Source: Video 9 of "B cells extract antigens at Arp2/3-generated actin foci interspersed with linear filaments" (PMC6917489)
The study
The authors image the actin cytoskeleton where B cells contact an antigen-bearing surface (the immune synapse), to learn how it is organised while B cells take up antigen. The surface is a plasma membrane sheet (PMS), made by sonicating HEK293T cells on glass and loaded with antibodies.

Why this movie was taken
To compare cells on a surface that engages the B cell receptor (BCR) with cells on surfaces that do not stimulate it. Living primary mouse spleen B cells expressing Lifeact-GFP (grey; labels F-actin) have spread on PMSs. Three panels side by side, each a separate field: left, labelled Antigen, anti-Igκ F(ab')2, a surrogate antigen that binds the BCR; middle, anti-MHC I; right, anti-MHC II, the latter two used as non-stimulatory substrates. TIRF microscopy shows only the cell surface close to the substrate. The PMS itself is not shown. Frames are 100 ms apart; the printed clock runs from 0.0 to 49.9 s. No scale bar is visible.

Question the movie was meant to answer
How do the arrangement and movement of F-actin at the contact surface compare between cells on BCR-binding and non-stimulatory substrates?

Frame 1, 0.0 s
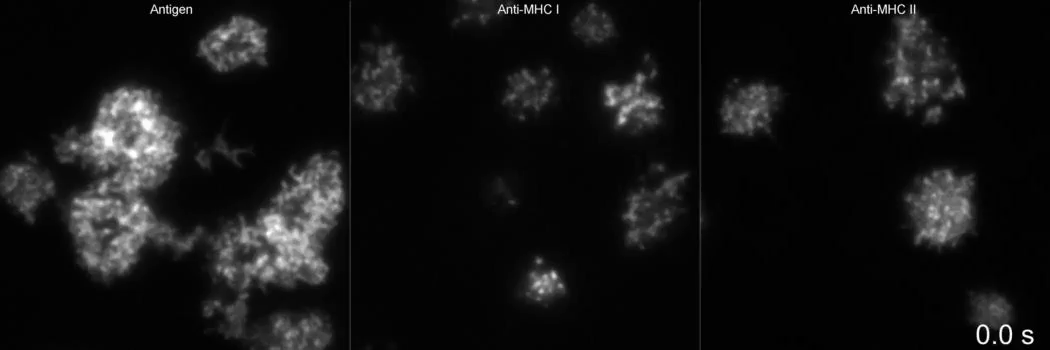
B cells take antigen from other membranes by binding it through the BCR at an immune synapse, then pulling it off and internalising it. In other work, BCR signalling drives actin polymerisation through Arp2/3 and formins, which spreads the cell, while actin and myosin IIA supply force for extraction. Here the plasma membrane sheet stands in for an antigen-presenting cell. Anti-Igκ engages the BCR, whereas anti-MHC I or II gives the cell something to hold without that stimulus, so the comparison separates BCR-driven actin organisation from that of adhesion alone.

The cells have already attached in all three fields, so initial spreading is past. On antigen, several cells have broad contacts, some abutting, filled with a dense Lifeact mesh of bright patches, short interlaced strands and dim gaps; ragged, branched extensions reach from their edges. A faint, isolated branching structure may be a protrusion of a cell whose body lies above the TIRF zone, or a cell fragment. On anti-MHC I and II most contacts are smaller, and F-actin appears more as separate puncta, though the larger anti-MHC II cells also hold abundant actin. Brightness partly reflects Lifeact expression and closeness to the substrate, and turnover cannot be judged from one frame.

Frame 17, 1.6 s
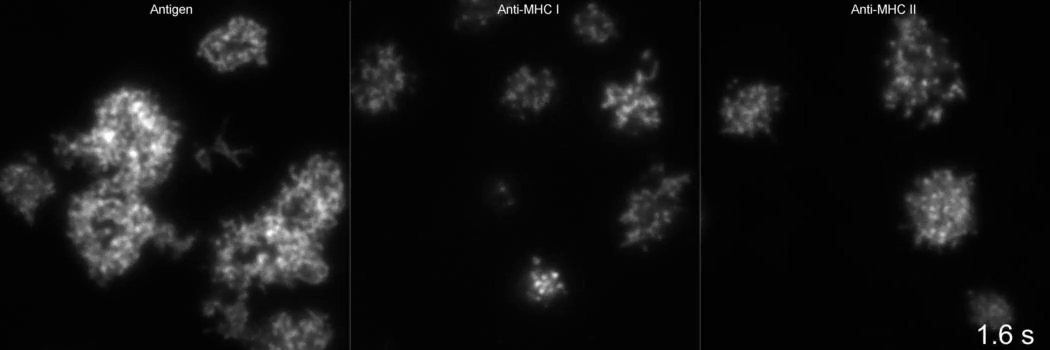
The B cells are already remodelling contact-surface actin while their footprints barely change, so filament assembly and loss are roughly balanced and the cells are not spreading. The change is piecemeal: most of the actin pattern survives one second. On antigen, the bright looped patch in the large lower-right cell loosens and dims but stays recognisable to 1.6 s, and a short spike at that cell's upper margin shrinks into the mesh. The dense network and its dim gaps persist, although their fine pattern shifts. Probably new branched filaments keep nucleating as older ones are severed, though membrane moving out of the TIRF zone could also dim a patch.

Remodelling does not require BCR engagement: on anti-MHC I one cell's coarse clumps divide into finer foci as a looped extension becomes clearer at its edge, and on anti-MHC II puncta rearrange in the uppermost cell. So far the substrates differ more in network density than in whether actin is mobile. The isolated branched structure keeps its outline, but this interval is too short to tell a quiet fragment from an active protrusion.

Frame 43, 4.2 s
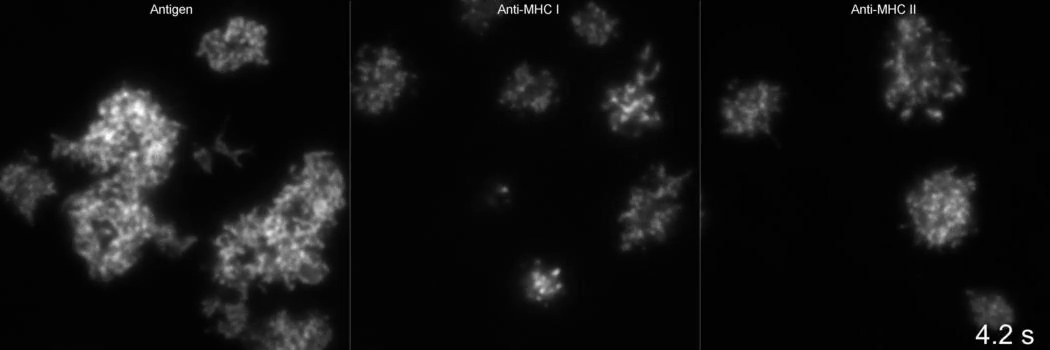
The B cells keep turning over contact-surface actin within nearly fixed footprints, now over seconds and at local sites. On antigen, the upper cell of the abutting pair loses its bright left-hand patch gradually, while a new dense patch builds near its opposite side, mostly after about 3.3 s, and a short spike becomes clearer at that margin. The topmost cell's dim centre partly fills with mesh, as does a gap in the large cell at lower right. These gaps therefore look like transient low-density regions rather than fixed actin-free zones. Local nucleation, probably by Arp2/3, would explain patches arising in place, although membrane settling into the TIRF zone could also brighten them.

Without BCR engagement, the anti-MHC I cell's looped extension becomes a beaded strand, and a tiny contact gains a brighter focus, perhaps a protrusion touching down. In the uppermost anti-MHC II cell, puncta near the edge become short, elongated strands. Puncta and strands are thus interchangeable forms, and dynamic actin still does not distinguish the substrates.

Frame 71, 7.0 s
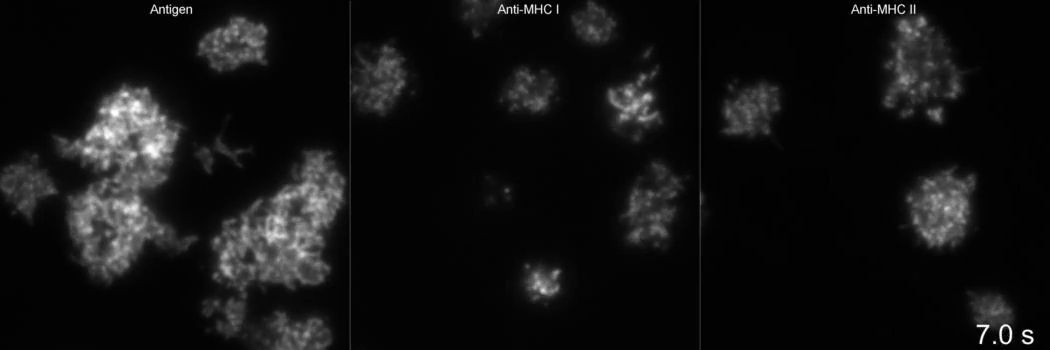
The B cells now extend and withdraw thin actin structures at their edges while the interior network keeps turning over, so even a stable footprint has an active margin. On antigen, the large cell at lower right develops a straight, finger-like strand along its upper margin within about half a second, and it persists to 7.0 s. It is probably a small filament bundle, as in a filopodium or ridge, though formin-driven growth is only a guess. Nearby, actin holds a small bright ring for the whole interval, so some network motifs outlast the fastest flicker. The upper cell's new dense patch condenses further and is at its brightest by about 7 s.

On anti-MHC I, the beaded strand dims toward its tip but stays attached, as that cell's body actin gathers into curved strands. The tiny contact's main focus dims without disappearing, so that point of contact is held. The uppermost anti-MHC II cell puts out a thin spike while foci at its lower edge cluster. Protrusion, like turnover, therefore does not require BCR engagement.

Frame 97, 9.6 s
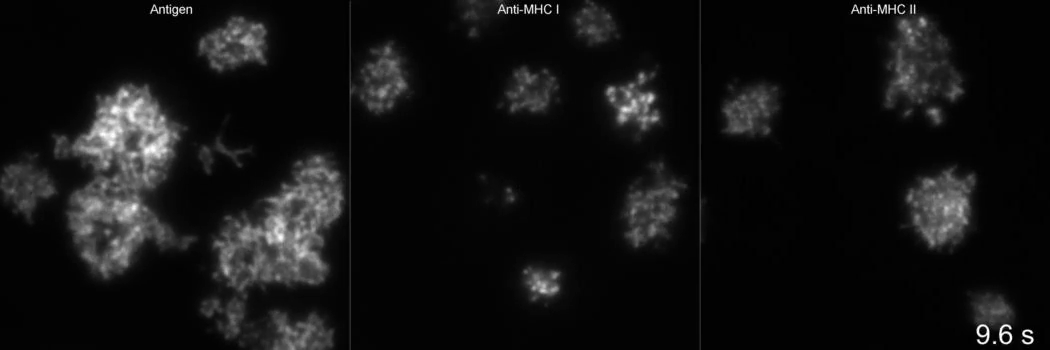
The B cell's dense actin patches now prove changeable: on antigen, the upper cell of the abutting pair keeps its bright patch until about 8.7 s, then redistributes it into elongated, interlaced strands by 9.6 s. That compact patch, which built up around 3 to 4 s, therefore lasted roughly five seconds, although the site stays rich in actin. Over the same last second, short, roughly parallel strands appear in that cell's hazier zone beside its neighbour. These changes are probably local shifts in the balance of nucleation and disassembly, although myosin pulling or membrane settling closer to the substrate could contribute.

The large lower-right cell fills most of the dim centre in its left lobe by about 9 s, so that gap is nearly closed. Its finger-like strand bows into an arch by about 8.3 s and then fades, as if it folded back or lifted out of the TIRF zone. On anti-MHC I, the beaded strand loses its outer part while that cell gathers actin into compact foci; on anti-MHC II, the uppermost cell's spike disappears by about 8 s. Short-lived protrusions thus remain common to all three substrates.

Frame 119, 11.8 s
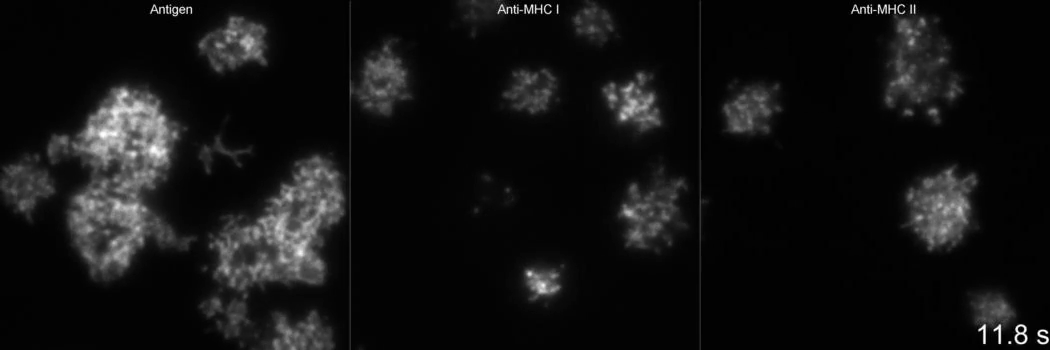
The B cells keep opening and closing gaps in their contact-surface actin while their footprints hold. On antigen, the upper cell of the abutting pair fills most of its dim central gap with fine mesh by about 11 s, and its neighbour's central gap narrows to a slit and partly fills. The large lower-right cell does the opposite: the nearly closed dim centre in its left lobe widens again from about 10.5 s, several-fold by 11.8 s, leaving a ring of actin around it. Local loss and gain of branched filaments would explain both, though membrane moving in or out of the TIRF zone remains possible.

The upper cell also condenses bright strands at its right side into a compact focus between about 10 and 11 s, which lasts to 11.8 s. Actin thus concentrates again where the earlier patch loosened, perhaps because nucleators or receptor signalling persist there. The parallel strands beside its neighbour break into foci by about 10.7 s.

On anti-MHC I, the large right-hand cell's mesh becomes more separate foci, with a bright one at its left edge; on anti-MHC II, the uppermost cell's lower-edge cluster resolves into distinct puncta. Patchy remodelling still occurs without BCR engagement, but within sparser networks.

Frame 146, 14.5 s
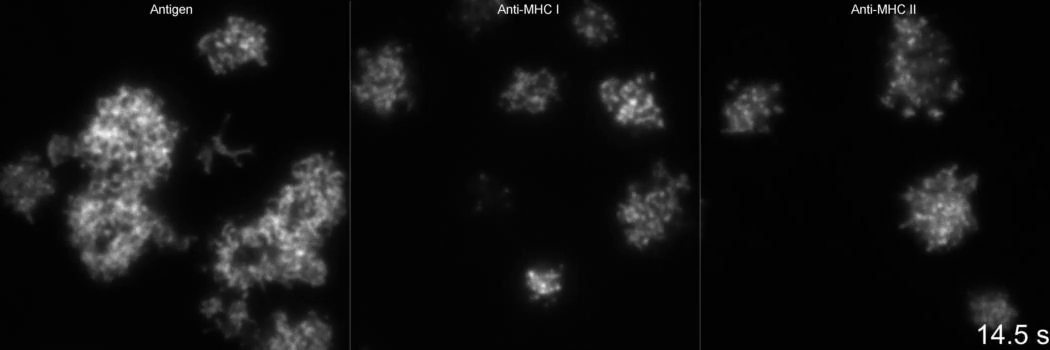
The B cell on antigen disperses its latest actin focus and evens out its network, so compact foci stay short-lived within a lasting mesh. In the upper cell of the abutting pair, the right-hand focus, condensed since about 10 to 11 s, weakens by 12.2 s and is gone by about 13.2 s. A bright bar on the opposite side of the same cell lasts beyond 13.6 s before spreading into its surroundings, where actin stays above the cell average, so neighbouring sites run on separate clocks. That suggests local control of nucleation and disassembly rather than one cell-wide pulse. The lower partner briefly shows a small focus inside its central gap, while the large lower-right cell widens its dim centre further, so the ring around it is now at its clearest so far.

On anti-MHC I, the large right-hand cell gathers separate foci into clumps and brightens overall, so its contact is probably strengthening, and the tiny contact fades, perhaps detaching. On anti-MHC II, the leftmost cell builds brighter actin along its lower edge. Sparse networks thus also regroup without BCR engagement.

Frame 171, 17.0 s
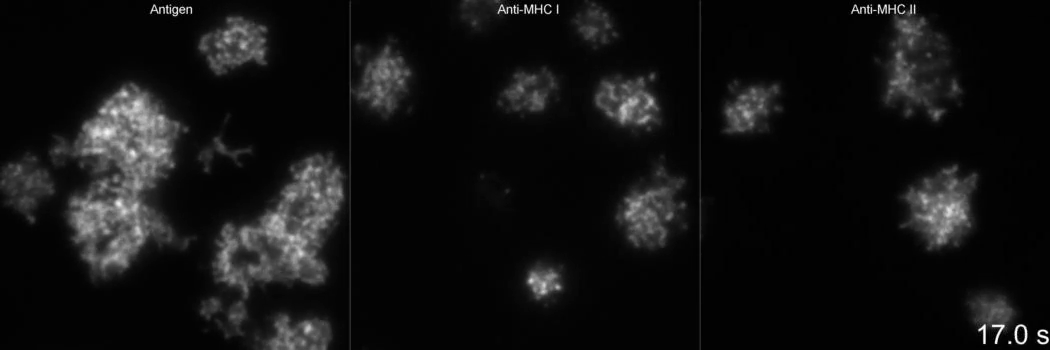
The B cell on antigen keeps rebuilding its mesh patch by patch while its margin carries a small protrusion. In the upper cell of the abutting pair, a bright focus on the left side lasts from 14.5 s to about 16.4 s, then blends into the mesh by 17.0 s. That is the side where the earlier bar spread out, so this region repeatedly sharpens and loosens its actin while staying enriched. Just beyond the right margin, a faint outlying focus already present at 14.5 s brightens from about 16 s, joined to the cell by a thin strand. This is probably the tip of a small bundle, with tip polymerisation or a tip contact both possible. The lower partner gains a bright focus near the junction and partly fills its central gap, while the lower-right cell keeps its ring.

On anti-MHC I, the upper right-hand cell rearranges clumps into curved bands, and the tiny contact nearly vanishes. On anti-MHC II, the leftmost cell's lower-edge actin breaks into puncta, making that accumulation transient too. Substrate still changes network density more clearly than remodelling.

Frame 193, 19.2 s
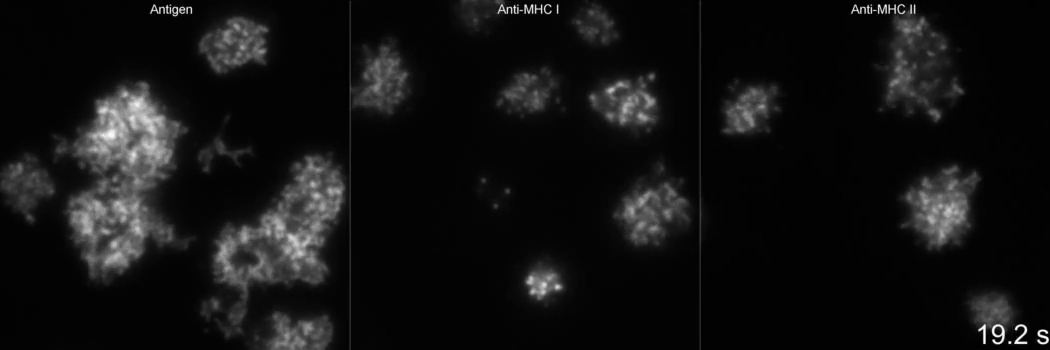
The B cells keep remaking contact-surface actin in place, and one weak contact renews its hold. On anti-MHC I, the tiny contact gains separate foci from about 18.1 s and shows three by 19.2 s. My earlier suggestion that it might be detaching now looks wrong: it probably touches the sheet intermittently through small actin-rich protrusions, without needing BCR engagement.

On antigen, the lower partner's focus near the junction fades by about 18 s, while the upper cell keeps concentrating actin on its left side and opens a small dim gap near its centre from about 18.1 s. Its right-hand spike persists, and a curved extension emerges from its top margin by 19.2 s. Local assembly and disassembly probably continue side by side. The lower-right cell's ring remains.

The upper right-hand anti-MHC I cell breaks its curved bands into foci by 19.2 s. The uppermost anti-MHC II cell instead lines up actin from its dense left side into an oblique, beaded chain that reaches a bright focus at its lower edge from about 18.5 s. Sparse networks thus switch between foci and extended strands in both directions.

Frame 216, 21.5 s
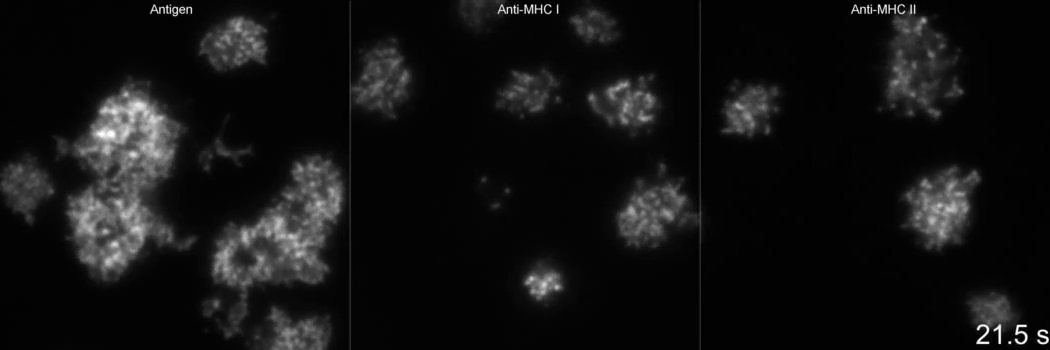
The B cell on antigen strengthens actin at one site while thinning it at another a short distance away, so assembly and loss stay locally controlled. In the upper cell of the abutting pair, the left-side focus broadens into a bright bar by about 20.4 s, in a region that has stayed enriched since the start. Nucleators or receptor clusters may linger there, though neither is labelled. From about 20.4 s, an oblique gap opens near the junction with the lower partner and remains at 21.5 s, probably through local disassembly or membrane lifting. The partner keeps a small bright focus inside its central gap throughout, even as mesh closes in around it. The lower-right cell's ring persists.

On anti-MHC I, the large right-hand cell extends a faint protrusion outward from about 20.4 s. The upper right-hand cell's foci rejoin into curved bands, and a faint, thin curve now outlines its left margin, separated from the body mesh by a dim strip. The tiny contact keeps its three foci, supporting a renewed hold. On anti-MHC II, the uppermost cell breaks its oblique chain back into separate foci by about 21.5 s, so this array lasted roughly two to three seconds.

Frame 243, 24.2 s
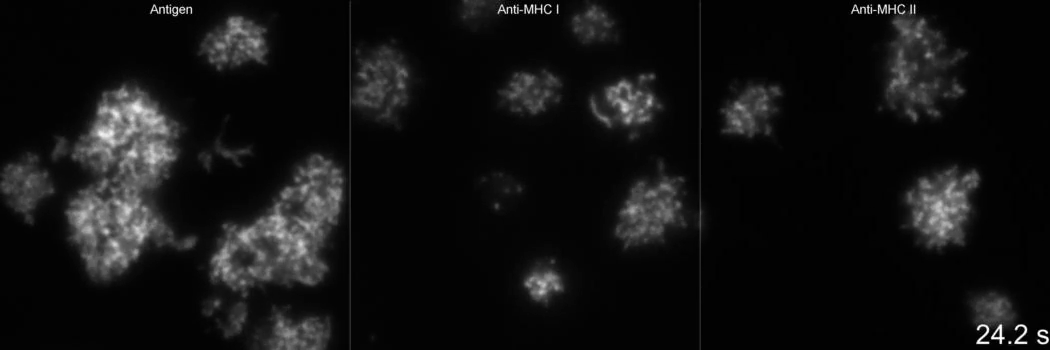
The B cell on anti-MHC I assembles a continuous actin arc without BCR engagement, so non-stimulatory contacts can build extended structures as well as puncta. In the upper right-hand cell, the faint margin curve seen since about 19.5 s dims near 22.5 s, then sharpens from about 23.3 s into a bright thin arc, distinct by 23.8 s. It is probably a bundle or the actin-rich rim of a small ruffle or fold, though an existing edge settling into the TIRF zone would look similar. The large right-hand cell's outward protrusion fades by 24.2 s. The tiny contact enlarges, adding new foci and a surrounding haze from about 23 s, so it is gaining hold. The uppermost anti-MHC II cell extends a beaded strand from its right side from about 21.5 s, which is still out at 24.2 s.

On antigen, the upper cell's left-side bar stays bright throughout. Its small central gap begins to fill over the last second, and mesh closes in around the lower partner's persistent central focus, while the lower-right cell keeps its ring. The lower partner's arm toward that cell brightens again at its outer end, so it is not a fixed remnant.

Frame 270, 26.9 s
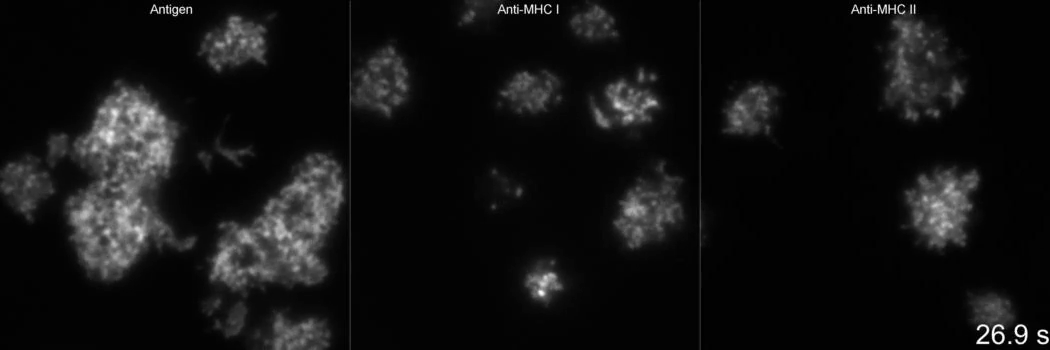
The B cell on anti-MHC I takes apart the actin arc it sharpened at about 23 s, so extended structures also turn over within seconds without BCR engagement. In the upper right-hand cell, the thin arc persists to about 26 s, then becomes a shorter, straighter strand ending in a clump by 26.9 s. Severing or loss of filaments is likely, although a ruffle rim folding or shifting relative to the TIRF zone would look similar. The lowest anti-MHC I cell concentrates actin into a compact focus from about 25.1 s, which persists. The tiny contact keeps growing, with bright foci at its edges and a hazy sheet between them by 26.9 s, so it is probably spreading onto the sheet.

On antigen, the upper cell's left-side bar stays bright and loosens only gradually. A dense patch builds near its right margin by 26.4 s, again at a site used earlier. The lower-right cell keeps its ring, now narrower than at 14 s, and anti-MHC II footprints hold steady.

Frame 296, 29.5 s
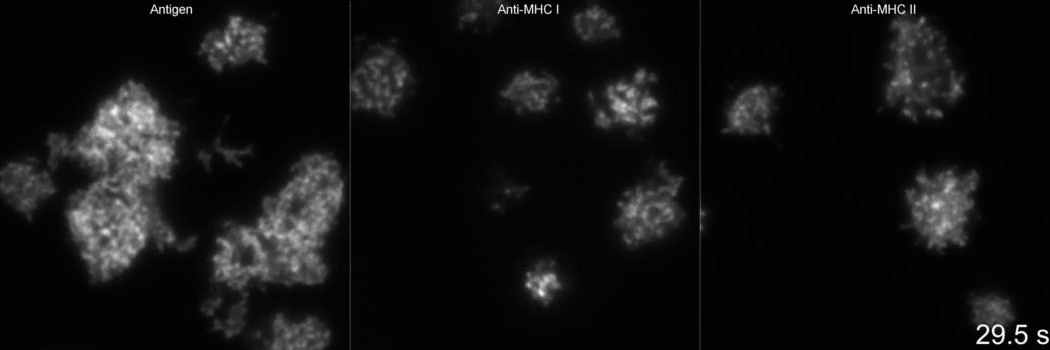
The B cell on antigen arranges part of its marginal actin into short, roughly parallel strands while the mesh behind keeps turning over. In the upper cell of the abutting pair, these strands appear at the right margin from about 28.2 s and end in small spikes by 29.5 s, just above the dense patch, which stays bright. They are probably small bundles or closely spaced ruffles. On the left, the same cell forms another short bright bar by 29.5 s, again in its persistently enriched region. The lower-right cell keeps its ring around a dim centre.

On anti-MHC I, the large right-hand cell shows a curved extension at its upper edge from about 27.8 s and a ring-like arrangement around a dim centre by 29.5 s, so such rings do not require BCR engagement, although this one's durability is untested. The upper right-hand cell breaks its remaining strand into foci, while the lowest cell keeps its compact focus. The tiny contact reaches its fullest extent at about 27 to 28 s, then shoots out a thin lateral strand near 29 s as its sheet-like part recedes; its lower focus stays. This looks like an exploratory extension followed by withdrawal. Anti-MHC II cells mainly rearrange puncta within steady footprints.

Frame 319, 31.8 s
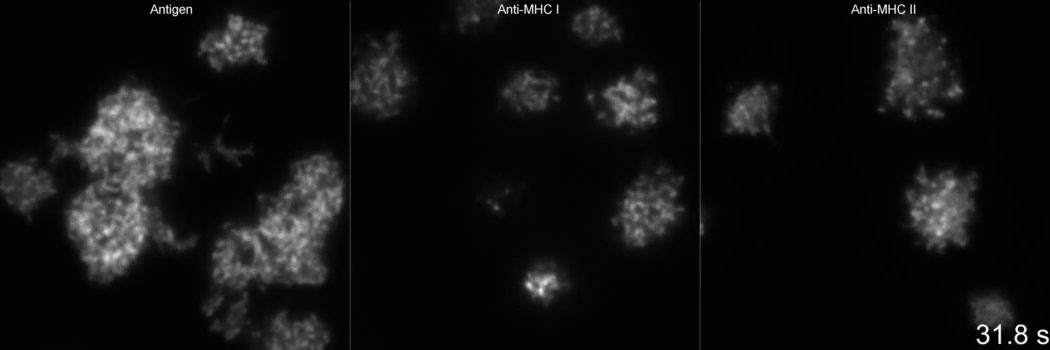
The B cell on anti-MHC I dismantles its ring-like actin within about two seconds, so this ring proves much shorter-lived than the one on antigen. In the large right-hand cell, the dim centre is still ringed at 31.0 s and fills with separate foci by about 31.4 s, while the curved extension at its upper edge breaks into faint puncta. On antigen, the lower-right cell still has a dim centre, now narrower and more irregular, and an oblique dim cleft runs beside it, setting the ring-bearing lobe apart from the rest. That contact may therefore be two merged lobes, or two cells. One pair of rings cannot show whether BCR engagement stabilises this motif.

The upper cell of the abutting pair loosens its dense right-hand patch from about 30.6 s, then opens small gaps near its centre and lower left. Its left side still concentrates actin at 31.8 s, and its top margin becomes blunter. Local disassembly probably outpaces nucleation at the gaps, though membrane lifting could contribute.

The tiny anti-MHC I contact retracts its outer parts but brightens its lower focus and adds another beside it, so it contracts rather than lets go. The large lower anti-MHC II cell disperses its bright central focus by about 31.8 s.

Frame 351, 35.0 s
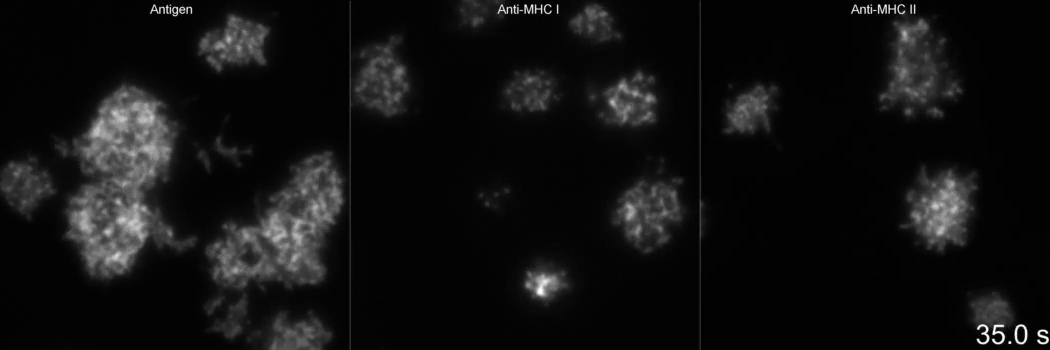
The B cell on antigen refills its gaps and evens out its mesh, so local losses of actin are repaired within seconds. In the upper cell of the abutting pair, the gaps opened by 31.8 s largely fill with fine mesh by 34.5 to 35.0 s. A bright focus just right of them forms by 32.9 s and blends away by about 35 s. The lower partner keeps actin at its lower edge and builds a dense patch on the flank facing its branched extension from about 34 s. Branched nucleation probably increases at that flank, though membrane settling into the TIRF zone could contribute. The lower-right cell's ring remains, but mesh encroaches on its dim centre, so even this recurrent motif is steadily remodelled.

On anti-MHC I, the large right-hand cell breaks its mesh into foci separated by wider gaps, and a few faint puncta remain beyond its upper edge where its curved extension broke up. The upper right-hand cell's clumps become more even foci, and the tiny contact rearranges into several small foci. On anti-MHC II, the leftmost cell's lower spike becomes clearer by 35.0 s.

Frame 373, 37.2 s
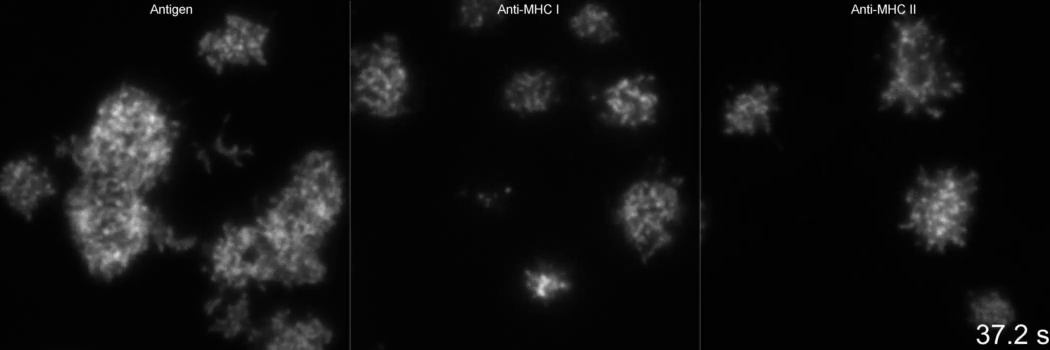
The B cells without BCR engagement reorganise their sparse actin into more connected forms, including a ring. In the uppermost anti-MHC II cell, actin clears from a central zone from about 35.7 s and leaves a dim centre bordered by strands, still open at 37.2 s. Gap-and-ring motifs thus occur on all three substrates. Local disassembly probably opens this one, though membrane lifting would look similar. On anti-MHC I, the large right-hand cell refills its wide gaps with finer mesh and draws its lower margin into a point from about 36 s. The tiny contact merges its foci toward two main sites at opposite ends, the right-hand one brightening from about 36 s, so it still grips the sheet at a few points. The leftmost anti-MHC II cell's spike fades.

On antigen, the lower partner keeps actin concentrated on both flanks and holds a small lower-edge focus. The lower-right cell's ring persists.

